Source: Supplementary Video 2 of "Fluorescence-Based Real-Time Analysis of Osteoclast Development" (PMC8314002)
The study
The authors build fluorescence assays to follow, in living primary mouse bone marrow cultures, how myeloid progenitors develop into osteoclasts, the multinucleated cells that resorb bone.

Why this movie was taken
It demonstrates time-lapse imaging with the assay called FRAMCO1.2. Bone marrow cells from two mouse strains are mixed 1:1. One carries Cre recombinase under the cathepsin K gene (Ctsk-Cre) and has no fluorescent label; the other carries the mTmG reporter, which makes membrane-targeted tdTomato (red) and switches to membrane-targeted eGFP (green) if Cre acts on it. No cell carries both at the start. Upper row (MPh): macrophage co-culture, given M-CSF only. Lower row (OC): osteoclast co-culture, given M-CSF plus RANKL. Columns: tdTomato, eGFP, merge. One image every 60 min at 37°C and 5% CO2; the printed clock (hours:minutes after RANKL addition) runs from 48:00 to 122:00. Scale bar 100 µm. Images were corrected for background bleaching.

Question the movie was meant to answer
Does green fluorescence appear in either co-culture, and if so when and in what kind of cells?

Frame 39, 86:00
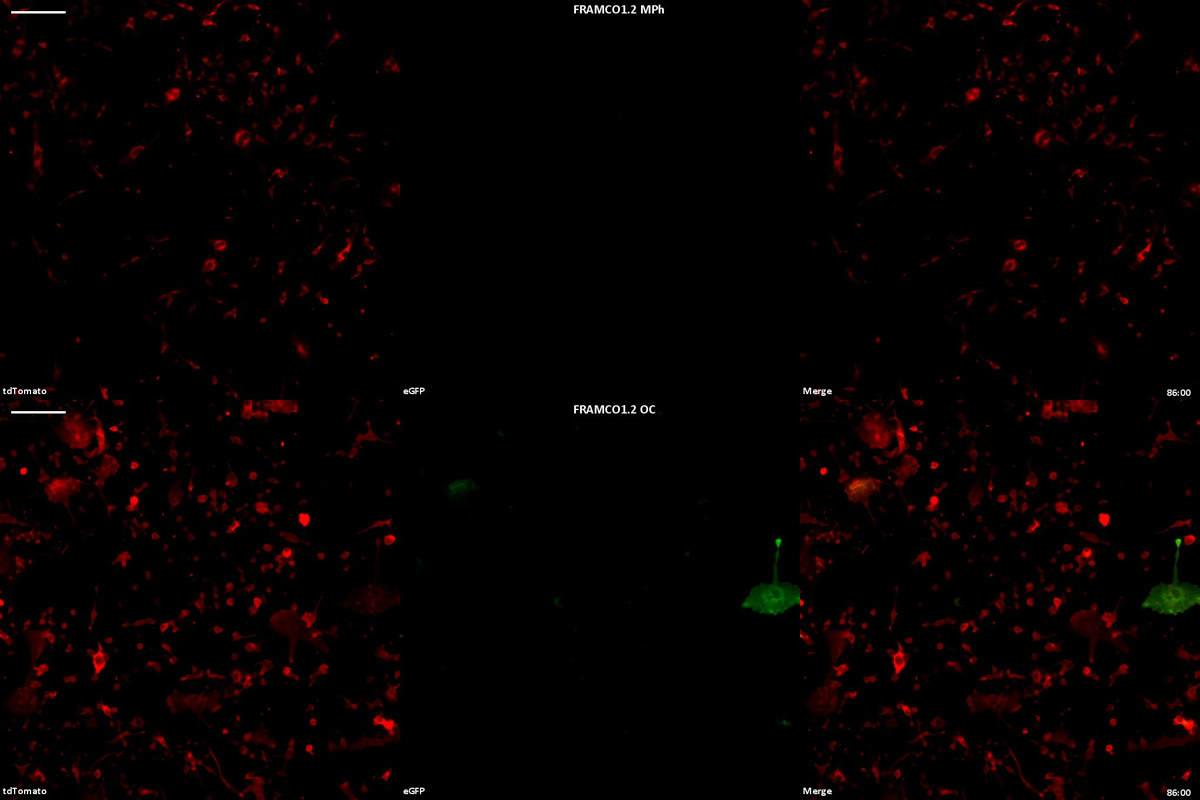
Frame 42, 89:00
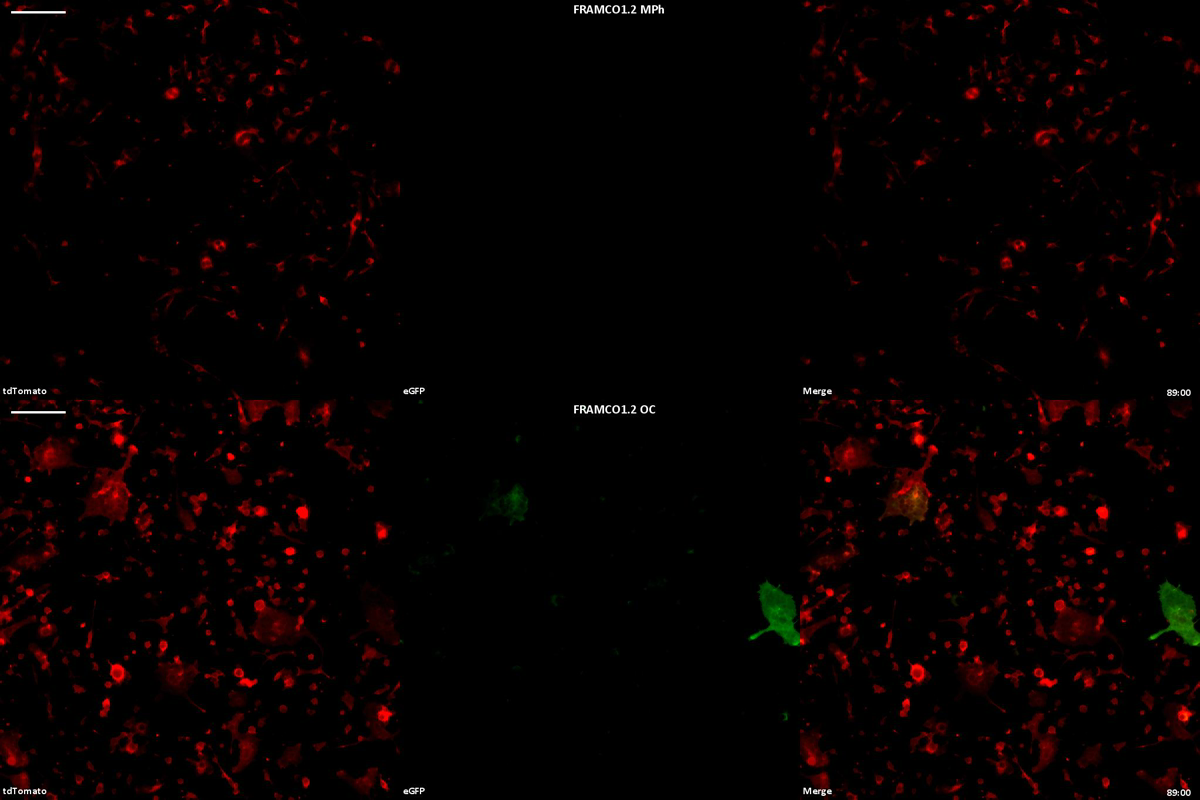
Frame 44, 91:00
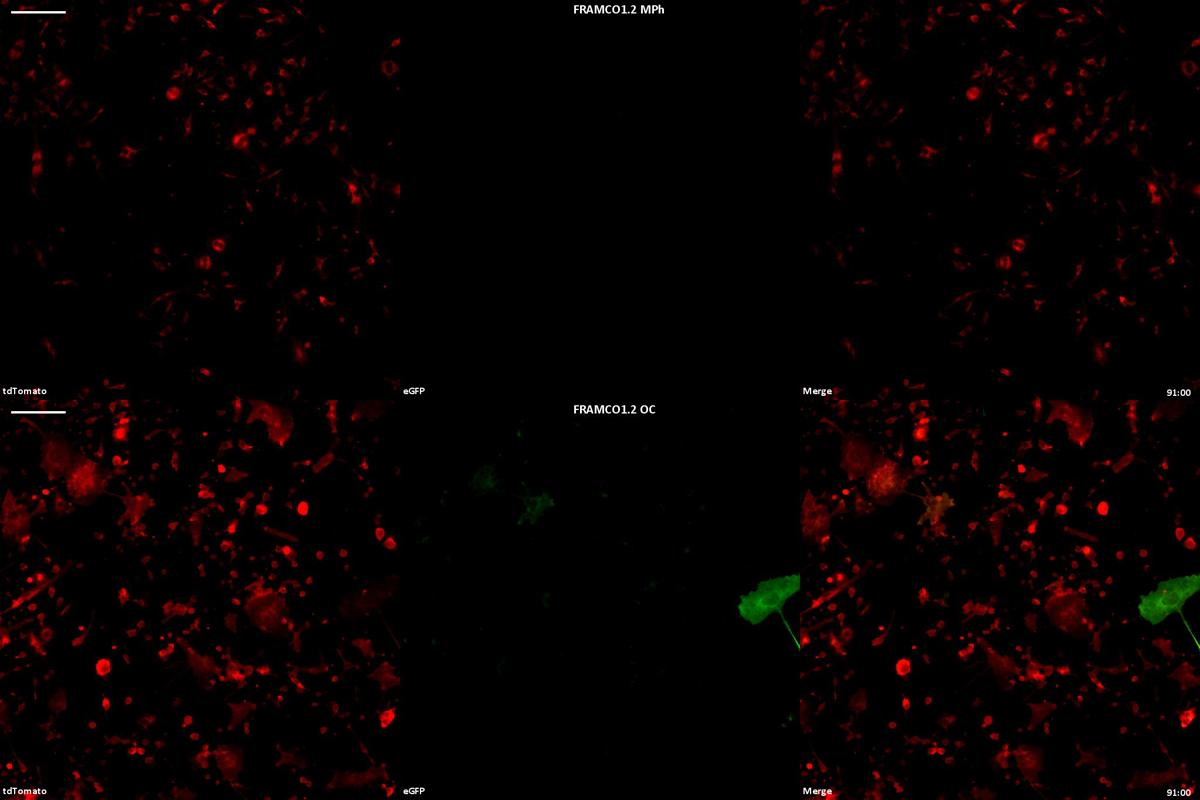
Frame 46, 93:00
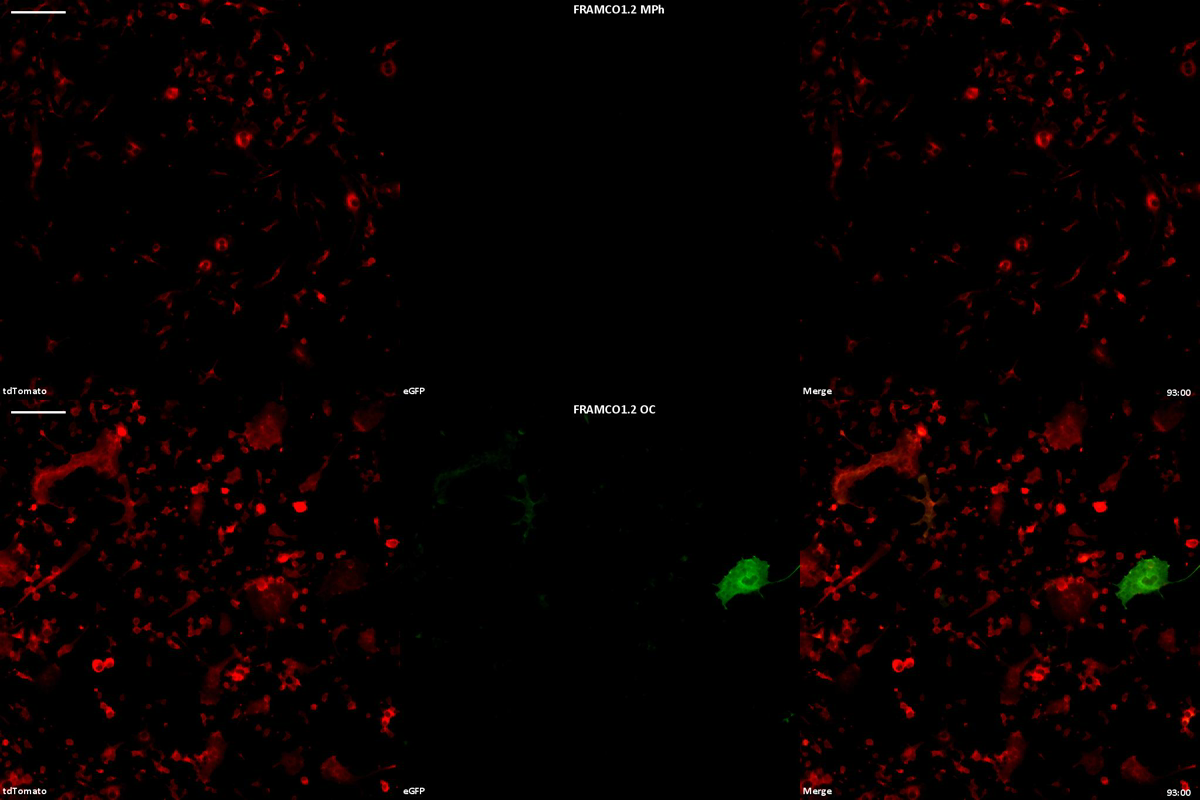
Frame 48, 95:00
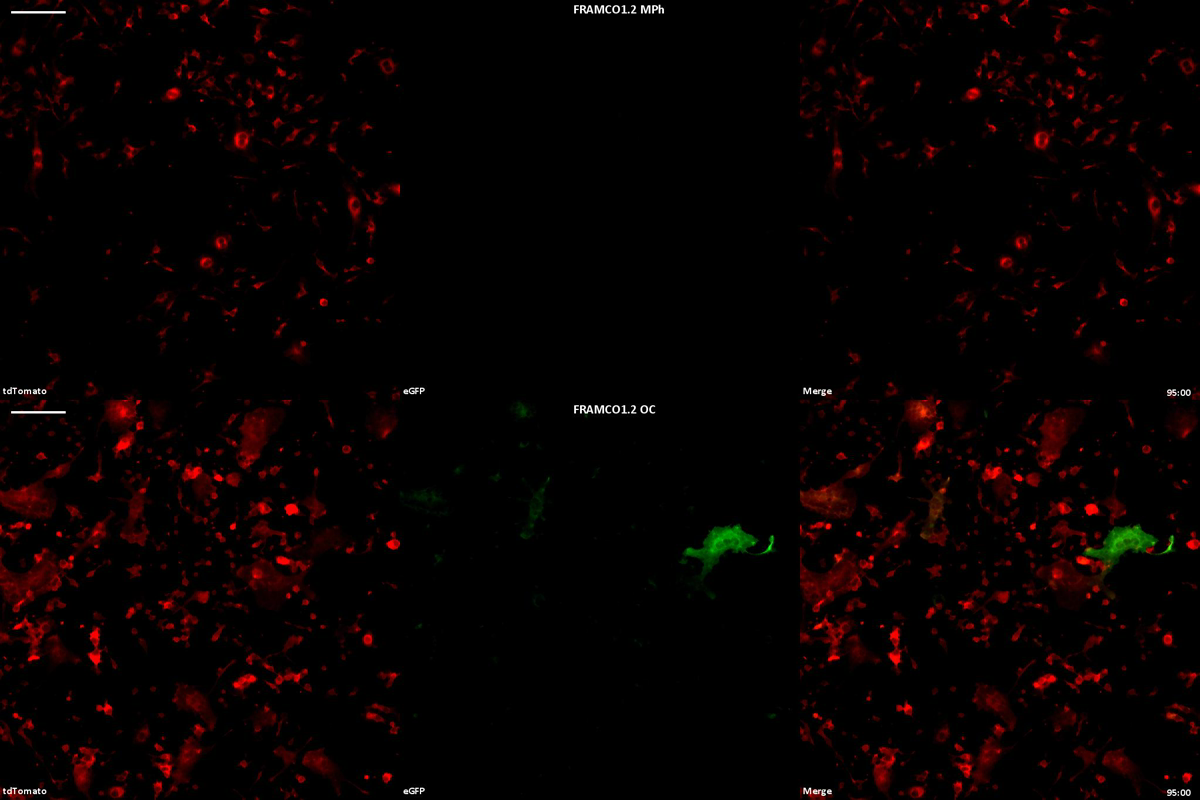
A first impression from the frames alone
A nearly stationary, tdTomato-rich cell seems to hold one site for about 36 h, and the giant hybrid settles around it without fusing. Across the contact sheets a very bright, ring-like or compact tdTomato object occupies nearly the same place from about 86 h to 122 h while neighbours migrate. A similar bright cell lies a short distance away from about 75 h. The third hybrid reaches this site around 109 h, and by 121-122 h the bright cell sits in the gap between the hybrid's nuclear-rich centre and its arching margin. It remains sharply tdTomato-rich and never clearly joins, although the hybrid merges with other cells nearby. It could be a fusion-refractory cell, an adherent focus that attracts or anchors the osteoclast, a dying cell being surrounded, or a cell inside another. Identity over the whole interval rests on position and is inference.

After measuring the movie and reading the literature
A stay-put cell divides, rejoins, gets overrun
One bright red cell that stayed within a patch under 100 micrometres wide for 36 hours was not passive: it rounded up, appeared to split in two and come back together as a two-nucleus cell, rounded up again, and was then overrun by a spreading giant bone-eating cell without clearly joining it.

The claim was that a tdTomato-rich cell holds one site from 86 to 122 h and that a giant hybrid osteoclast settles around it without fusing. What cannot be tested comes first: there is no nuclear, viability or actin stain, no z stack, and images are hourly and partly saturated. Everything below concerns one lineage in one movie.

Drift is small and no frames repeat. An automatic tracker failed, so the cell was seeded by eye and refined. It ends 22 µm from where it began, within a 58x80 µm range, but moves about 12 µm each hour and had migrated in by 85 h. Few sites in this field stay occupied as long (0.1-1.2%). This is not special to osteoclast culture: 4 of 4 chosen bright cells in the M-CSF-only row are stiller.

What the cell does meanwhile is more informative. At 90-92 h it is a sphere; at 93 h there are two abutting spheres; at 95-96 h two bodies about 33-42 µm apart; at 97 h one body again, which then shows two nuclear voids side by side. I infer division followed by failed cytokinesis or reunion of sisters. A thin bridge could have joined them throughout. Against simple reunion, red signal then rises above the daughters' sum (45-47k to 61-68k). A screen of all six rows recovered this event but no second example: five new hits, none a clear split and reunion. A ring cell in the M-CSF row rounds and re-spreads as one body, which is only compatible with the idea.

From about 109 h the cell rounds again and mostly stays so: failed mitosis or dying, undecided. The hybrid overlaps it at 114-115 h, is off it at 117 h, and encloses it at 119-122 h. The red body does not disperse. Green over its centre is 17-33 in the last five frames, not bleed-through, but red cells elsewhere reach 21. Membrane above or below, a phagocytic cup, or early fusion all remain possible; 'without fusing' means only not visibly by 122 h. Identity across 115-116 h is the weakest link. The hybrid swept about half the quadrant and covered other bright red cells as well, so attraction or anchoring is not supported. Red bodies also lie on green giants in Video 3.

The source paper does not report it in text, Figures 6-11 or the supplement. Incomplete cytokinesis with binucleation and repeated failed mitosis is published for this culture type (PMC4751386). What remains is one apparent 2-3 h separation before reunion: a new instance of known behaviour.

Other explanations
(a) Focus that attracts or anchors the hybrid: ~0.03; one encounter, and the sweep covers 49% of the quadrant. (b) Dying or mitosis-arrested at f62-75: ~0.5 for that phase, compatible with the main reading; for, >=10 h rounded with nuclear voids lost; against, no fragmentation; no viability stain. (c) Engulfment, phagocytic cup or beginning fusion at 118-122 h: ~0.2; for, extra green centred on the body, red-green correlation 0.54, 0.53, 0.75 at f73-75; against, only 0.14 at f72, red does not disperse, and hybrid membrane above or below explains it. (d) Swap to another cell at f67-69: ~0.15; before that <0.1. (e) Two unrelated cells met and fused at f46-50: ~0.15; the rise in red fits this somewhat. (f) Sisters only abutting at f50-57: ~0.2. (g) Inert debris: ~0.03; it changes shape and extends processes.

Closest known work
Nearest: PMC4751386 (Takegahara; passages opened): RANKL-treated mouse marrow macrophages undergo incomplete cytokinesis to 4C binucleate cells, some re-enter mitosis and fail again, 11% of fusions involve such cells. Same: binucleation by division, second rounding. Left as new: in one cell the sisters look apart for ~2-3 h before reuniting, at ~93-97 h; its movies were not viewed, so this may be there too. PMC6221100 (passages opened): fusion pairs of divergent motility, phagocytic cup 43%, from top 5.2%, human cells. PMC7554939 (review passages opened): mobility heterogeneity, phagocytic cups, binucleate cells may come from cytokinesis. PMC3349023 (passages opened): osteoclast fusion and fission. PMC11090133 (search abstract only): late cytokinetic regression in hepatocytes.

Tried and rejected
Automatic track from f24: lost at f27, then locked on the panel label; discarded. Drift and duplicate frames as causes: excluded. Red-to-green bleed-through: rejected (0.9 at f66, 1.8 at f70). Attraction: not supported, half the quadrant is swept. RANKL-specific immobility: rejected, 4 of 4 M-CSF cells are stiller (gyration 3.0-6.4 px). A broader first doublet screen on 4 rows gave 3 hits in this RANKL row, all the same lineage (two of them not divisions), 0 in the M-CSF row, 11 in Video 3 RANKL and 1 in Video 1 RANKL; of these 12, 8 were viewed and none was a clear division and reunion, though Video 3 is crowded. The stricter screen gave 0 in Video 3 RANKL.

